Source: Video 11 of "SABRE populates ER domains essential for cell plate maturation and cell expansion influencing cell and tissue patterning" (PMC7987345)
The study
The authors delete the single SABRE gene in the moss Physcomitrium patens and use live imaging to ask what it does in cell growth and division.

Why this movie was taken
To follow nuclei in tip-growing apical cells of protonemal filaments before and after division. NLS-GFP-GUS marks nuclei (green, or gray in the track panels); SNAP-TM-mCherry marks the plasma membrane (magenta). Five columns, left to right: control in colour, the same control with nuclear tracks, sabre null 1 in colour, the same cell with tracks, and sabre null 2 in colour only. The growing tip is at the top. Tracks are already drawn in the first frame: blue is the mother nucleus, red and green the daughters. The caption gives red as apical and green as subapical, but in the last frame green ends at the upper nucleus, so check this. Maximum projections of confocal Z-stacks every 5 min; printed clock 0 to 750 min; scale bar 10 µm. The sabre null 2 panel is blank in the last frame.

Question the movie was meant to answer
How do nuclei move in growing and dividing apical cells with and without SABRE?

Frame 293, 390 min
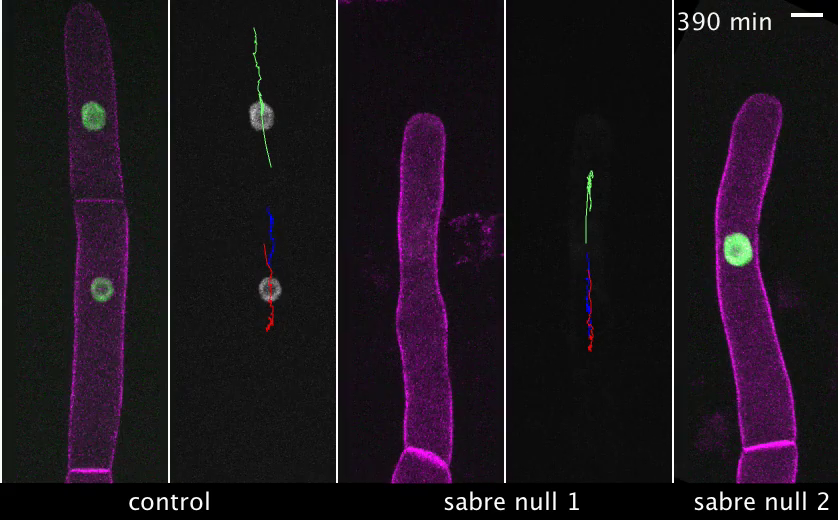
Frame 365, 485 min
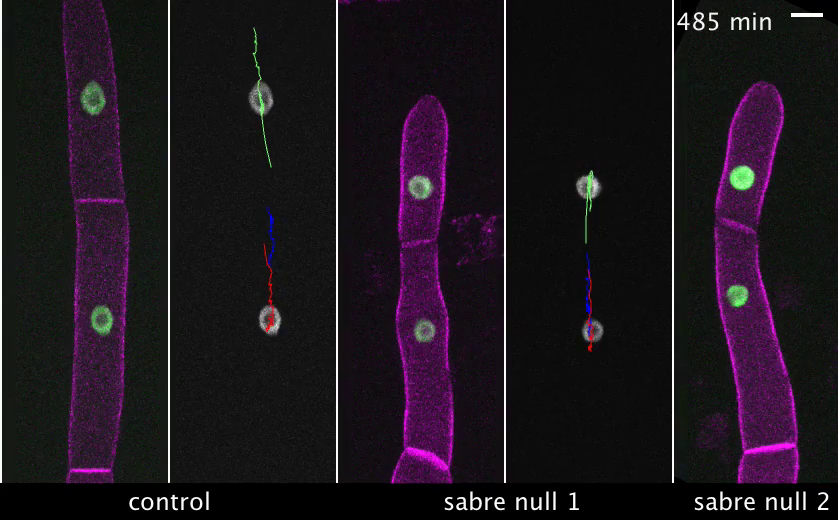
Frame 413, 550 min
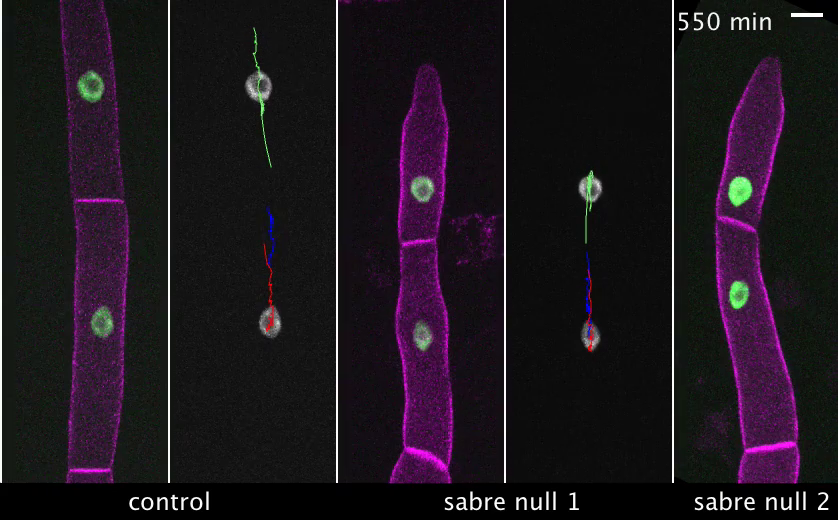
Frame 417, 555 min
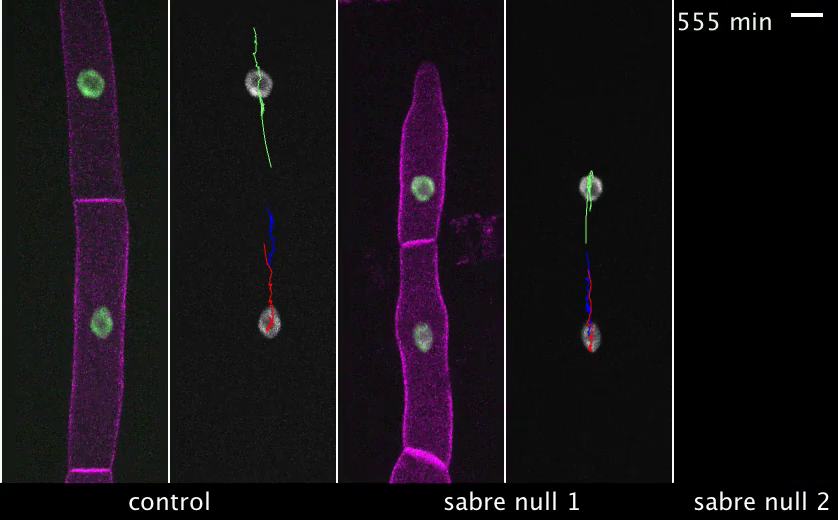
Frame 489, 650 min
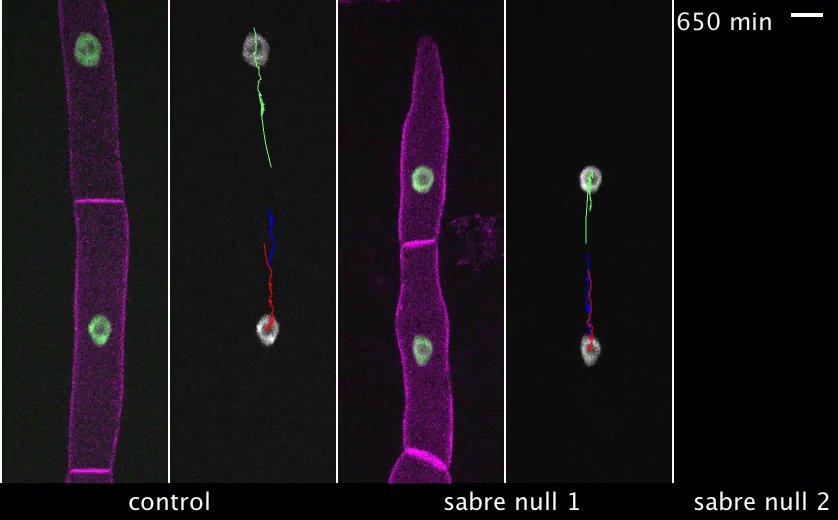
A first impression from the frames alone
The large nuclear retreat in the nulls looks like a separate second event, not a larger version of the control's retreat. Seen: each null apical nucleus first slips back a few µm (about 440-470 min), comparable to the control's 350-385 min slip. It then holds nearly still until about 490 min and only afterwards drops quickly toward the new wall by 505-510 min. Relative to loss of nuclear NLS-GFP, the first slip falls at about +50 to +75 min in control and nulls alike. The drop comes at about +100 to +120 min, when the control nucleus (about 405-425 min) is already moving tipward. This revises my notes, which added the two steps together as one exaggerated retreat. Inference: without SABRE the normal rearward phase may be intact, and a later handover to forward transport may fail for a short time. Transient loss of the tipward pull, excess rearward motor activity, or displacement by a vacuole or a cytoplasmic shift could each produce it.

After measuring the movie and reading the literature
Mutant nucleus's big retreat comes in two steps
In three of four informative moss cells lacking SABRE, the tip cell's nucleus first slipped back a little after division, paused, and only later dropped quickly toward the new wall, while neither of two control nuclei made the late drop.

After a moss tip cell divides, its apical nucleus moves toward the tip, slips back, then follows the growing tip: phases I, II and III. The paper reports that without SABRE phase II is extreme. Is that retreat one enlarged slip or two events?

What cannot be answered comes first. No microtubule, motor or vacuole marker is present during the retreat, and sampling is 5-10 min, so the cause is untested.

In this movie both nulls show two steps. From about +45 to +80 min after loss of nuclear NLS-GFP, all three cells make a similar slip: 4.3 µm in the control, 3.9 and 3.2 µm in the nulls. Null 1 then holds near 17 µm; null 2 turns forward by 2.2 µm. Only afterwards do they fall, from 17.0 to 9.2 µm by +120 and from 15.2 to 4.9 µm by +110, while the control moves forward at about 4 µm/h. Walls are steady, so it is not drift.

Other movies support this in part. In Video 10, null 1 slips from 17.4 to 13.6 µm, waits about 40 min, then drops to 3.6 µm; null 2 has a plateau with a weak slip and a late drop, its end read by eye. The Video 8 null shows no fast drop before its movie ends. So the late drop is in 4 of 5 nulls and 0 of 2 controls, and a clear slip precedes it in 3 of 4.

Several measurements go against a simple account. Video 10 null 1 slips later than its control. The drop has no fixed age. A convincing forward turn between steps is seen in only 1 of 4 cells, so 'forward transport starts, then fails' rests on one cell. Nuclear elongation persists after the drop, so it is not evidence for pulling. Tip growth speeds up near the drop here but stops in Video 10 null 1.

The paper draws the pattern without describing it. Its kymograph of this null shows a shoulder then a spike under one phase II bracket, while Fig 6 supplement 1 labels the plateau phase I. Its measure, the closest approach to the wall, cannot separate the steps.

The nearest paper opened is the source itself. New is only the two-step timing and its consequence for that measure. The KCH kinesin paper it cites could not be opened. This is a modest refinement of a reported phenotype; one uneven phase II remains a serious rival.

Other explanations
1. One exaggerated phase II with uneven speed (the paper's framing), about 40%. For: Fig 6C brackets both steps as phase II; in 3 of 4 nulls the interval has no convincing forward movement (Video 11 null 1 and Video 10 null 1 only hold; Video 10 null 2's return from 17.1 to 18.8 µm is one 10 min sample). Against: Video 11 null 2 moves 2.2 µm forward between steps; speed changes sharply.
2. Tip-growth restart displaces the nucleus, about 10%. For: tip advance speeds up near the drop in 2 of 2 Video 11 nulls (null 1 tip 45 to 34 px over 400-480 min, 34 to 5 px over 480-540). Against: Video 10 null 1 stops lengthening at 35.8-36.1 µm at 160-180 min, as the drop starts; Video 10 null 2 shows no clear acceleration.
3. Vacuole or cytoplasmic shift in the apical cell, about 15%: untested, no marker. The subapical nucleus does not drop, which does not exclude it.
4. Excess basal motor force or lost apical force: cannot be separated here.
5. Drift, focus or display artefact, under 3%: walls are steady, two marker lines agree.
6. Shared environmental or light trigger, about 5%: Video 11 drops fall at nearly one clock time (490-510), but Video 10 drops do not, and controls do not drop.
Percentages are for partly overlapping alternatives.

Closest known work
Nearest paper opened: PMC7987345, the source. Same phenotype, same cells and a kymograph in which the step is visible; left as new is only the split into two steps, their timing against controls, and the inconsistency in phase labels.
Yamada and Goshima 2018 (KCH kinesin, Plant Cell): likely the closest mechanistic paper; cited by the source for the three phases and for kinesin-14 driving basal movement. Not found in the search and not opened, so it could already describe similar steps.
Leong et al. 2020 (kinesin-13, prophase apical movement): known only through the source; not opened.
PMC8298521 (opened): moss KCHb in gravitropism; the only match for nuclear migration was the citation of Yamada and Goshima.
PMC7606470 (opened; no match for nucleus or moss): abstract reports Arabidopsis ARK1 kinesin binding atlastin RHD3 to move ER; not nuclear retreat.
PMC8015250 (abstract only): fission yeast nuclear movement toward growing tips; different mechanism.

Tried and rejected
Drift and splices: walls steady. Tip-growth restart as general trigger: contradicted by Video 10 null 1. Fixed age for the drop: rejected; about +95 in both Video 11 nulls, about +110-130 from visible mitosis in Video 10 null 2 and about +180 in null 1. 'Pull' from nuclear shape: not supported; skew is positive in null 1 but mixed in null 2, and elongation persists after the drop. Video 10 ring tracking: no output in a check, wrong in a check for nuclei; a check accepted only where overlays sit on the nucleus (control from 50 min, null 1 throughout, null 2 to 260 min). Null 2's drop after 260 min was read by eye. Track colours: green marks the apical and red the subapical nucleus, opposite to the caption.

